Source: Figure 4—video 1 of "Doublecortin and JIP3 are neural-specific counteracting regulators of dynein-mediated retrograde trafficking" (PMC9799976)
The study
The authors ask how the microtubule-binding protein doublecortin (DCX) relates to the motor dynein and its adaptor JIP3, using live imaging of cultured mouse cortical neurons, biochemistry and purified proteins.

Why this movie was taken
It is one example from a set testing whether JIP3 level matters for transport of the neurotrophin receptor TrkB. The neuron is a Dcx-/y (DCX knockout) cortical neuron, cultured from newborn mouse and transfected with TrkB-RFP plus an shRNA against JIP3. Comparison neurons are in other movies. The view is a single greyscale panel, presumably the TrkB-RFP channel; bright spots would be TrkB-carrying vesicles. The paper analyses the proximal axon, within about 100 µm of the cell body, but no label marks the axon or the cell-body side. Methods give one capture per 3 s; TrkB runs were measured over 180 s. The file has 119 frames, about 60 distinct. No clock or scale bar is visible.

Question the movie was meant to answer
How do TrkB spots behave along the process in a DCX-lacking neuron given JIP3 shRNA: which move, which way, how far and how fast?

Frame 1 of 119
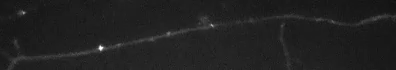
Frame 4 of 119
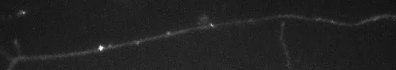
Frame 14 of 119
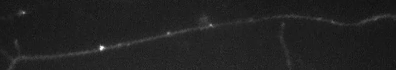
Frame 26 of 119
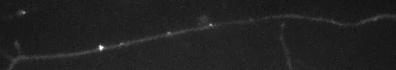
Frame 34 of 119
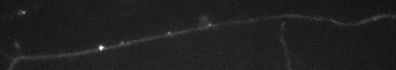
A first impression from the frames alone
A TrkB carrier keeps returning to one home site after excursions in one direction. Seen: the dim carrier starts near one place, goes out toward the brightest compartment and comes back by frame 14. It then returns to nearly the same place after later displacements (frames 52-54, 57-68, 80-97, 111-118). Most excursions are toward the branched end. At the home site it is usually sharp and sits at one edge of the axon; when displaced it is usually dimmer and nearer the midline. Background knowledge: bidirectional motors and tethers can both produce oscillation. Inference: repeated return to one place fits a fixed anchor, such as cortical actin, a microtubule end or an ER contact, with a motor intermittently pulling against it. A pure tug-of-war has no reason to prefer one place. With JIP3 reduced, a motor may be too weak to break the tether. Vesicle identity in frames 4-14 is uncertain, and focus could explain part of the blur.

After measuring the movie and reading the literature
A receptor carrier jitters around one axon stretch
In one nerve-cell process, one dim receptor-carrying spot (of three parked carriers that moved away in this movie) makes a double trip toward a bright compartment, comes back once to its start, and then jitters within a short stretch; what holds it there is untested.

What could not be tested comes first. There is no control-shRNA movie, no anchor marker and no z-stack, and mean reversion was measured on one carrier only. The cause is therefore open.

What is seen: a dim TrkB spot beside the brightest compartment starts near x=119, travels 9-11 px toward that compartment, comes partly back, goes again, and returns by frame 15. That is one full return. It then jitters about x=120 for 53 images. The jitter (SD 1.46 px) exceeds a static neighbour (0.32) and synthetic fixed spots (0.18-0.24 on clean axon, up to 0.76 on busy axon). Displacement stops growing, and a mean-reverting model beats a random walk even without dim images. So this carrier is confined.

Homing is not general here. Of three parked carriers that moved away in this movie, one returned; the carrier near x=210 shifted about 10 px and stayed, and a second carrier left for good. The movie also ends with the home carrier wandering from 116 to 123 px.

The first reader's finer points fare unevenly. Leftward images slightly outnumber rightward ones (10 against 7 of 53). The spot is dimmer when left, and in the home phase nearer the midline, also in bright images. A fixed synthetic spot is falsely placed left when very faint, but this can explain only about 3 of the 10 left images. In the large early excursion the carrier keeps to its edge, against the midline claim.

The reader missed a second carrier. It arrives by frame 9, parks at x=128 on the opposite edge, and is gone by the late 90s. At frames 101-107 a spot runs to the bright compartment while another stays home. Passing is the simplest reading; a swap is possible.

I favour ordinary back-and-forth within a limited stretch, about 60%. Parked spots also jitter in the Dcx-/y movie without JIP3 shRNA, and the paper's kymographs show zigzag parked traces under JIP3 overexpression. Neither was tested for confinement, and scales are uncalibrated. The preferred stretch itself remains unexplained, so a tether or a cage stays possible. Nothing links it to JIP3.

The paper counts movements under 5 µm as stationary and measures net retrograde runs, so such motion is visible in its figures but not analysed. The nearest known result is back-and-forth BDNF-TrkB carriers in sensory axons; vesicle reversals and preferred pause sites are also known. What is left is a single carrier's return. Faster imaging with labelled microtubules and actin, in control and JIP3-shRNA neurons, would decide.

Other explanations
(a) Fixed tether (actin, ER contact, microtubule end) pulled by a weak motor: about 15%. Untested: no anchor marker, no control shRNA. For: one full return after 9-11 px; mean reversion; position, dimness and lane change together in the home phase. Against: 1 of 3 displaced carriers returned; the centre shifts (about 119 at frames 15-21, 121-122 at 27-45); last images wander.
(b) Local cage or obstacle (bright compartment left, parked carrier right): about 15%. For: published pauses near stationary organelles; position variance after the second carrier leaves (2.9 px², 10 images) exceeds any 10-image window before it (at most 2.3). Against: opposite edges, and one apparently passed the other; the timing test (rank 1 of 59 shifts) was chosen after seeing the data and is driven by frames 1-13; one event.
(c) Measurement or focus artefact for most of it: about 5%. For: false left shifts in the faintest images. Against: confinement holds in bright images, references do not dim, and the early excursion is visible by eye. Focus of this carrier alone was not testable.
(d) Vesicle swap: about 5%. Single-image steps of 6-9 px in frames 1-9 and the overlap at 101-105 leave identity open; the late 'home' carrier could be the second one.

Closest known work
Nearest: PMC9008462 (opened in passages): BDNF-quantum-dot/TrkB carriers in DRG axons include a 'back-and-forth' class that repeatedly changes direction in short stretches and a 'stationary, vibration-like' class. Same: cargo family and motion. Differs: sensory axons, read as diffusive. Left as new: one carrier's return to its start, and its dimming when displaced.
PMC10662051 (opened): purified motors on vesicles give pauses and reversals; in vitro, no preferred site. 
PMC7873188 (opened): synaptic vesicle precursors pause and sometimes reverse at fixed microtubule-end sites; different cargo and organism. 
PMC6579510 (opened): mitochondria share pause foci, many beside stationary mitochondria. 
PMC12772503 (opened): Syd (JIP3/4) loss raises the static share of fly vesicles; no homing in passages read. 
PMC5550851 (opening of abstract only): JIP3 mediates anterograde TrkB transport.

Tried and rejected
Drift: at most about 0.4 px. Global focus: references do not follow the carrier. Pure localisation noise: rejected by synthetic spots and static reference. Fit bias as the whole reason for left excursions: rejected, covers about 3 of 10 images. Departure and return at frames 101-107: more likely the second carrier passing. Neighbour-quiets-carrier: post hoc and dominated by frames 1-13. Frame 9 fit was pulled by the saturated neighbour; its peak position was used in a check. Integrated-intensity blinking test: uninformative.

